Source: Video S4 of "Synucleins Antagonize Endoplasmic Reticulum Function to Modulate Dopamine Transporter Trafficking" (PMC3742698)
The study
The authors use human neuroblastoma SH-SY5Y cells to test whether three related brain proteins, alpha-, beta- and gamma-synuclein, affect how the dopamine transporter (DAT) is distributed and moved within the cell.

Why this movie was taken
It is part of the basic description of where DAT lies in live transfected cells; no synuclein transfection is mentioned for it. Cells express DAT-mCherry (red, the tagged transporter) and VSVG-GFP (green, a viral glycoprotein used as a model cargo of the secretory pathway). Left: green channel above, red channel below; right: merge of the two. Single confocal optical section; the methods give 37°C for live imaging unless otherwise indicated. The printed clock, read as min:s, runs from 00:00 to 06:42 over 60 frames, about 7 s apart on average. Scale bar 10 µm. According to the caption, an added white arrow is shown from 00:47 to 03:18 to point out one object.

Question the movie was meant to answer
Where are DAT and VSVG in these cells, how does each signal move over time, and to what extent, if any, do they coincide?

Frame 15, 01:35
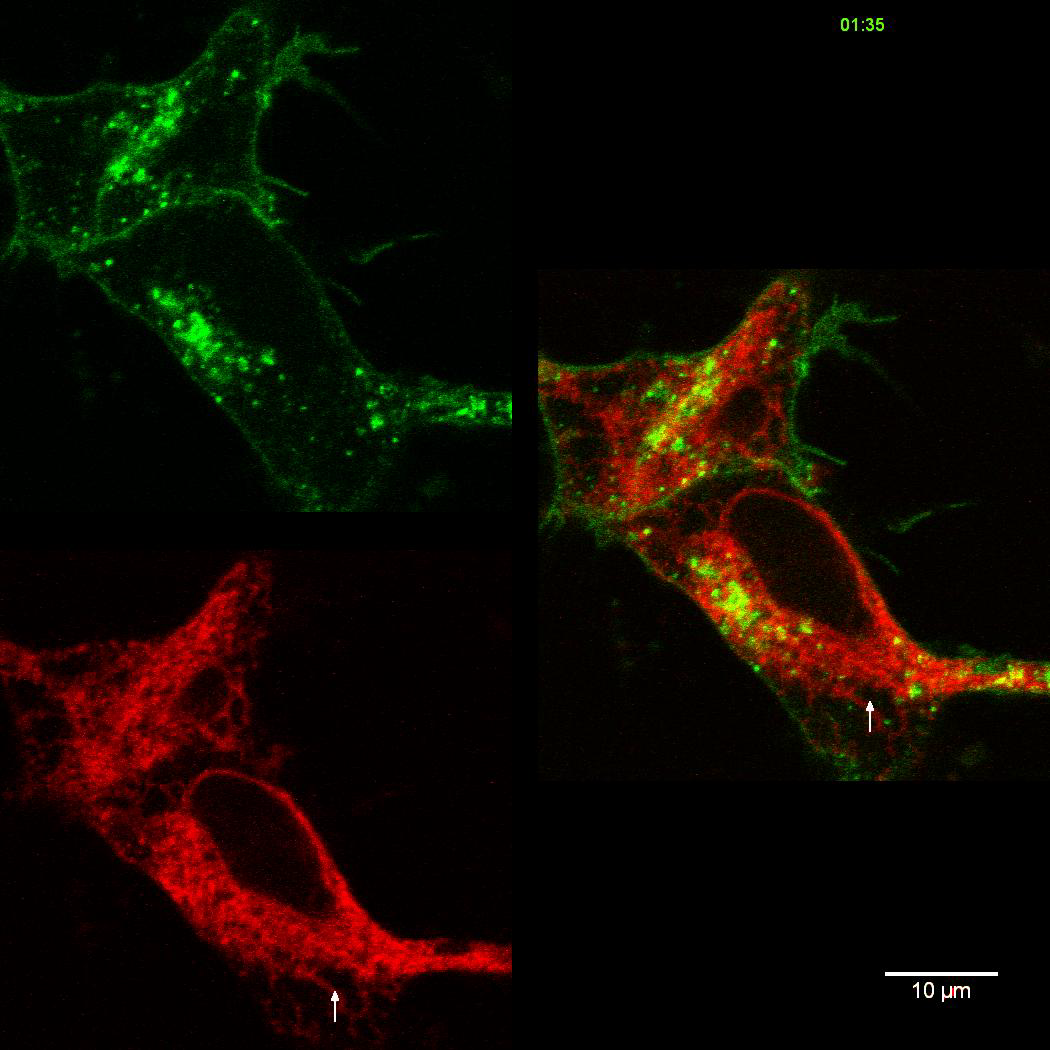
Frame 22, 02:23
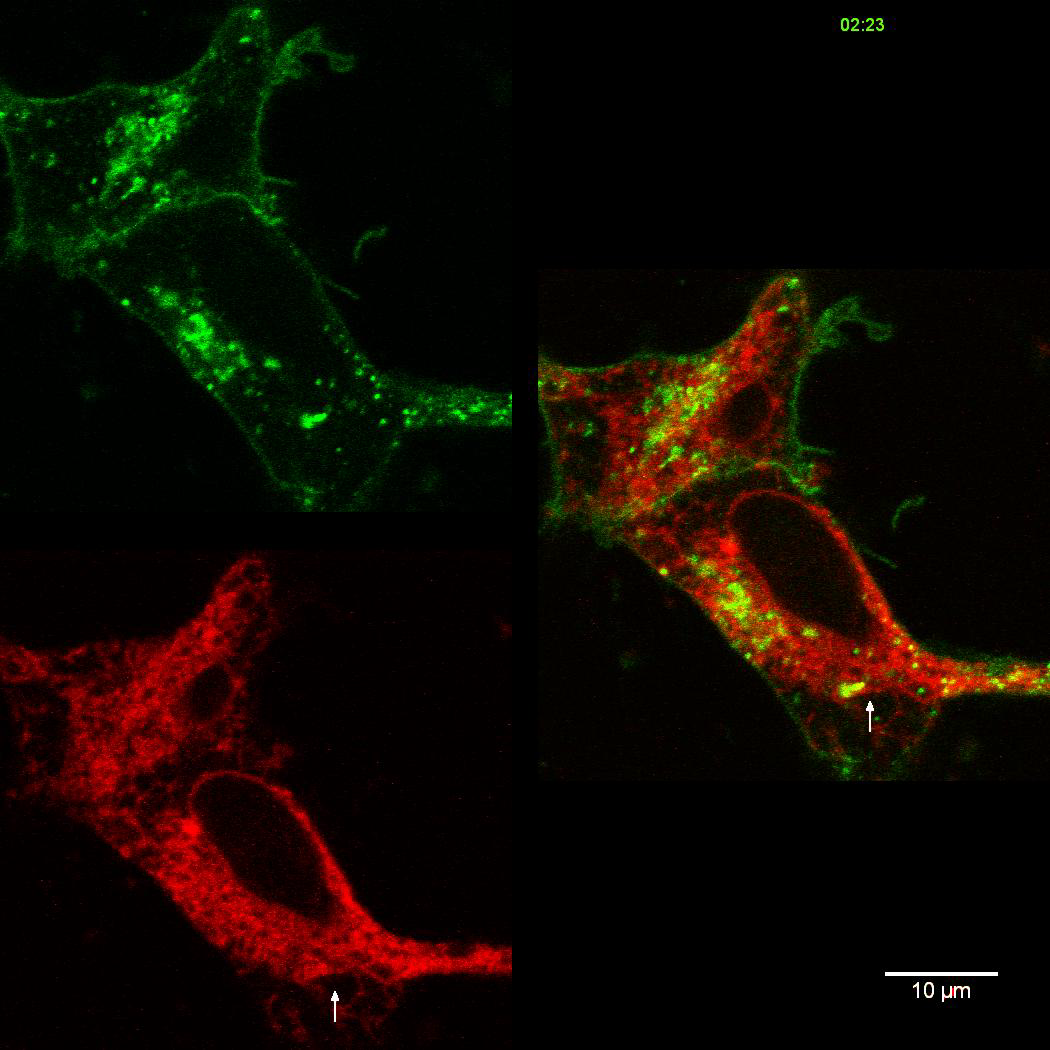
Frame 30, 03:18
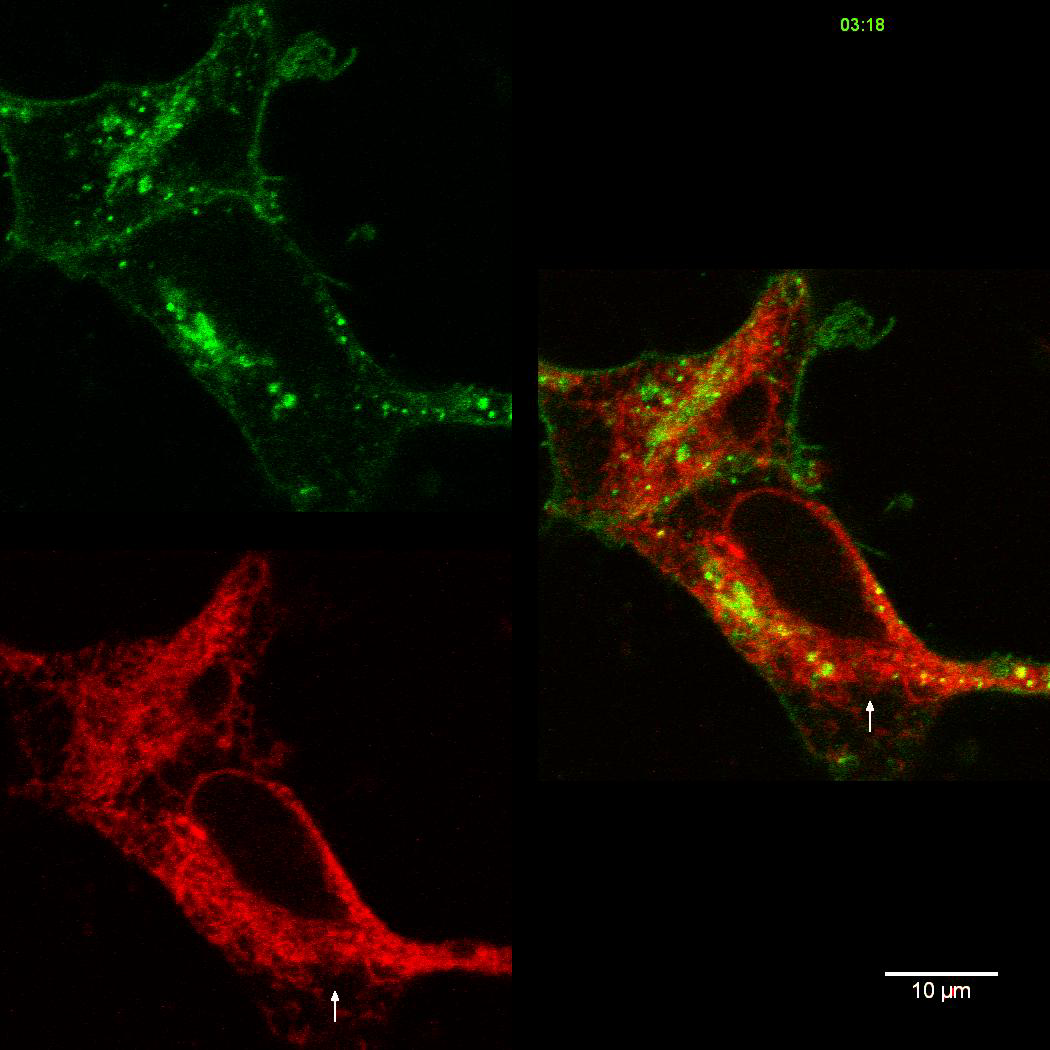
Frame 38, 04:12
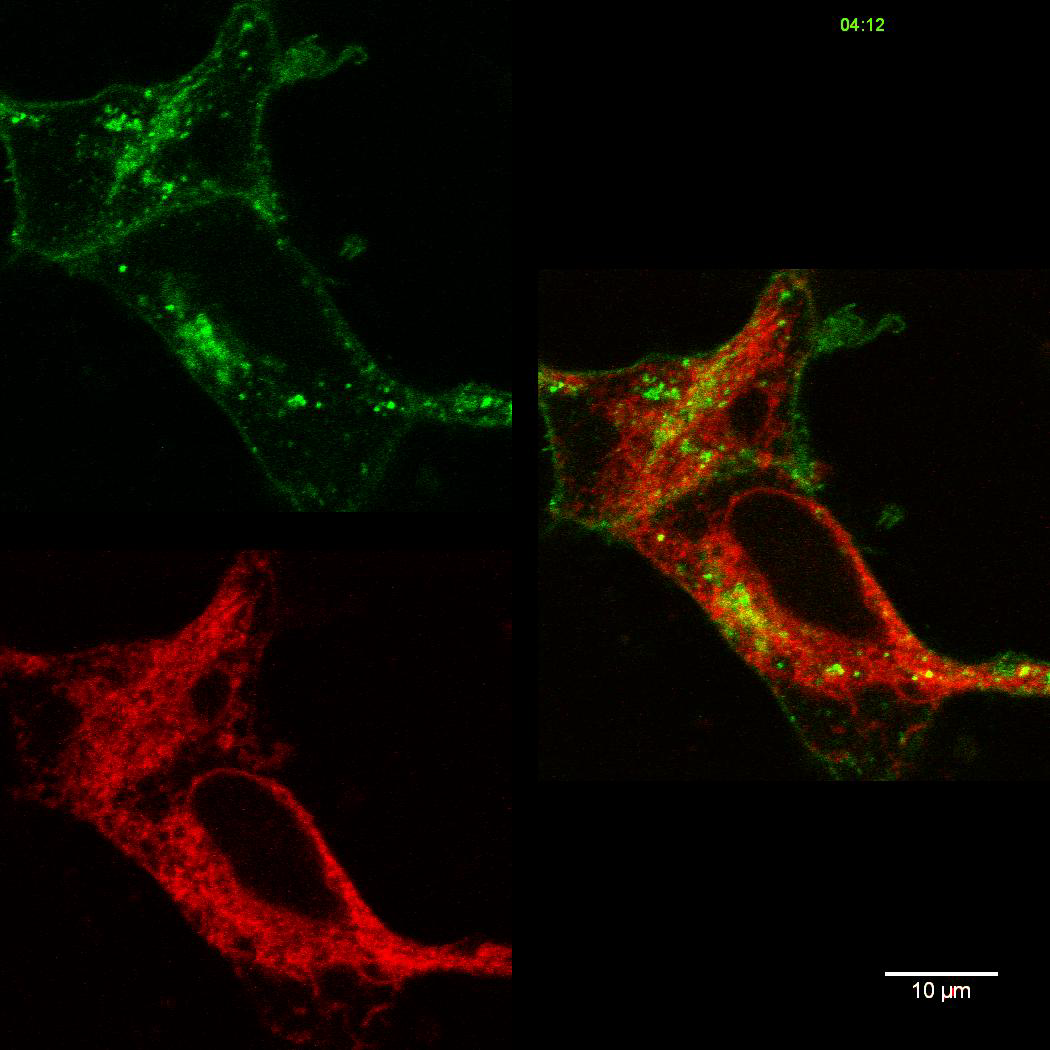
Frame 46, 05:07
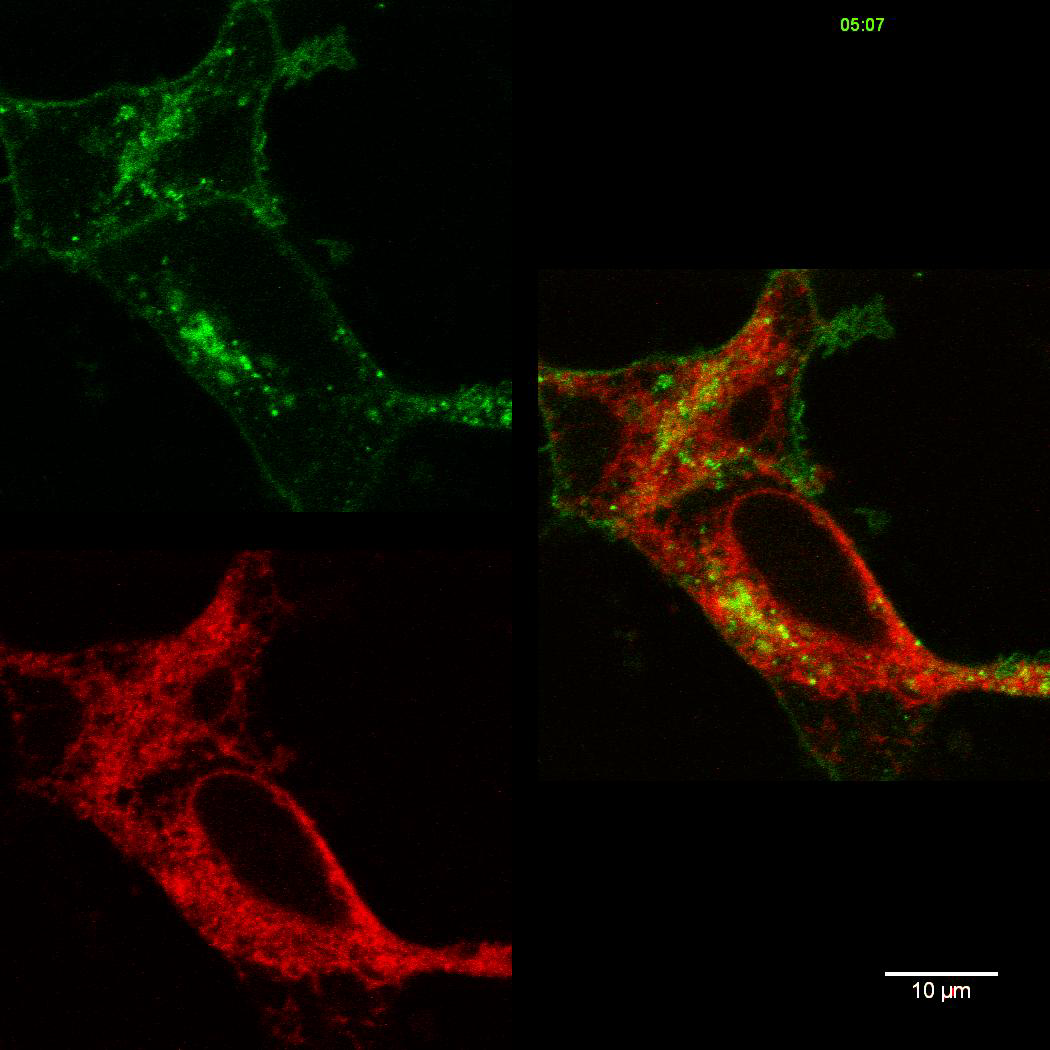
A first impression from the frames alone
DAT appears ahead of VSVG each time a shared structure moves quickly. Seen: at 01:08 a DAT body lies about 1.6 µm ahead of the VSVG body, and VSVG is near that spot at 01:15. Notes 3 and 7 record the same order at 02:09 to 02:16 and 05:14 to 05:20, with DAT brightening at the destination before VSVG. Three of three in the same order is suggestive. Inference: the simplest cause is a fixed delay, with VSVG read before DAT in each cycle. If so, the movie under-reports coincidence for every fast punctum, so the apparent lack of DAT on small moving puncta is weaker evidence than it looks. The biological alternative is a DAT-bearing ER tubule that leads or pulls the attached endosome, since ER tubules and endosomes are known to move together in other cells.

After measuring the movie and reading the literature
Red "leads" green because it was scanned later
In 12 of 14 fast moves of one large body the red transporter signal lies toward where the green cargo goes next, most likely because the microscope recorded the red picture about half a cycle (roughly 3 to 4 s) after the green one; the one other testable two-colour movie shows a similar lag.

A large round body at the base of the neurite carries both the dopamine transporter (DAT, red) and the viral cargo protein VSVG (green). When it moves quickly the two colours separate, and red usually lies ahead. The first reader saw this three times and offered two readings: a fixed delay between channels, or a DAT-bearing ER tubule leading the endosome.

The separation is real, but not "each time". In frame 11 red lies 19 px (1.7 µm) along the path that green takes only by frame 12. Over all 14 moves of at least 8 px, 12 favour the forward side; the average red signal peaks halfway between the present and next green positions, while green tested the same way falls at 0 and 1. Three moves show little lead and one is negative. All this comes from one body in one cell, plus a later structure that follows the order on its faster steps but not on two small ones.

Red foretells the next step, not the last: its offset is about 0.6 of the coming displacement, with no clear dependence on the previous one, and in three of four sharp reversals it had already turned. A scanner that takes green first and red about half a cycle later would do this.

Two controls favour the microscope over the cell. In the upper cell, red again resembles the next green frame more than the previous one; the rest of the lower cell shows no lag. In Video S2, the only other testable movie, DAT falls about midway between successive ER-dye frames, with the right sign in 47 of 50 frames, while each channel against itself is symmetric. The cycle there is about 20 s rather than 7 s, so the lag grows with the cycle. The cause remains inferred: Methods do not give the scan order and Table S3 was unavailable, and no ER marker was imaged in S4.

The consequence is narrower than proposed. Delay can hide shared cargo on fast puncta, but nearly still puncta also average almost no DAT, and the delay-corrected position does not reveal it; a spot of 10 grey levels would have been detected on average. The 26 brightest fast steps do show some red, with large error, so a positive minority remains possible. The authors' shared vesicle is supported: allowing for the delay, its colours usually travel together.

In the passages read the paper mentions neither offset nor delay. The problem is known from method papers (PMC3984138). This is an ordinary acquisition artefact and a caution for reading S2 and S4.

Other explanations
(a) A DAT-bearing ER tubule leads or pulls the endosome. For: DAT lies in a mesh; ER-endolysosome contacts are known; 4 of 14 moves depart from a half-step lead, as does no lag in the rest of the lower cell. Against: lead tracks the next step including 3 of 4 reversals, and similar lag occurs in the upper cell and in S2 between DAT and an ER dye. About 6% as main cause; a small extra lead is not excluded. No ER marker was imaged in S4, so this was not tested directly.
(b) Green bleed-through into red. Against: simultaneous bleed-through would sit on the green spot, not half a step ahead, and the bright green body of frame 50 (194) has red excess of only 4 at its peak. About 1%.
(c) Panel misregistration or chromatic shift. Against: a fixed shift cannot change with direction; the regression has an intercept. Under 1%.
(d) Chance or mesh brightness confusing the tracker. Against: permutation p<0.0005. About 2% overall; probably behind some of the exceptions.

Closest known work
Nearest, PMC3984138 (opened): non-simultaneous two-channel imaging displaces rapidly moving vesicles and defeats pixel colocalization, with 5-6 s live intervals. Same problem; differs in cargo (EGF/integrin) and widefield imaging. All that is left as new is the size and direction of the lag in this paper's S2 and S4.
PMC3759922 (abstract opening only): correlates dual-colour trajectories rather than overlap; same remedy, different data.
PMC8316374 (opened by search terms): SNX19 tethering to the ER restricts endolysosome motility; about 80% of motile LAMP1 puncta were associated with ER tubules. Bears on the biological rival; no DAT/VSVG, no leading tubule in the passages read.
PMC11318672 (abstract opening only): mitochondria hitchhike on tubular ER; related mechanism, different organelle.

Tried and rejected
First search window for the DAT body favoured the next VSVG position; repeated with symmetric discs, same answer. Step profiles of all small puncta gave no usable delay because average DAT on them is near zero; turned into a sensitivity test with injected spots placed exactly at mid-step, an ideal case. Neurite lag too noisy. Lower-cell pixels outside the body gave no lag. S2 whole-cell drift regression gave slope 0.47, r 0.35 before channel alignment; kept only as agreeing with a check. S1, S3 and S5 unsuitable.

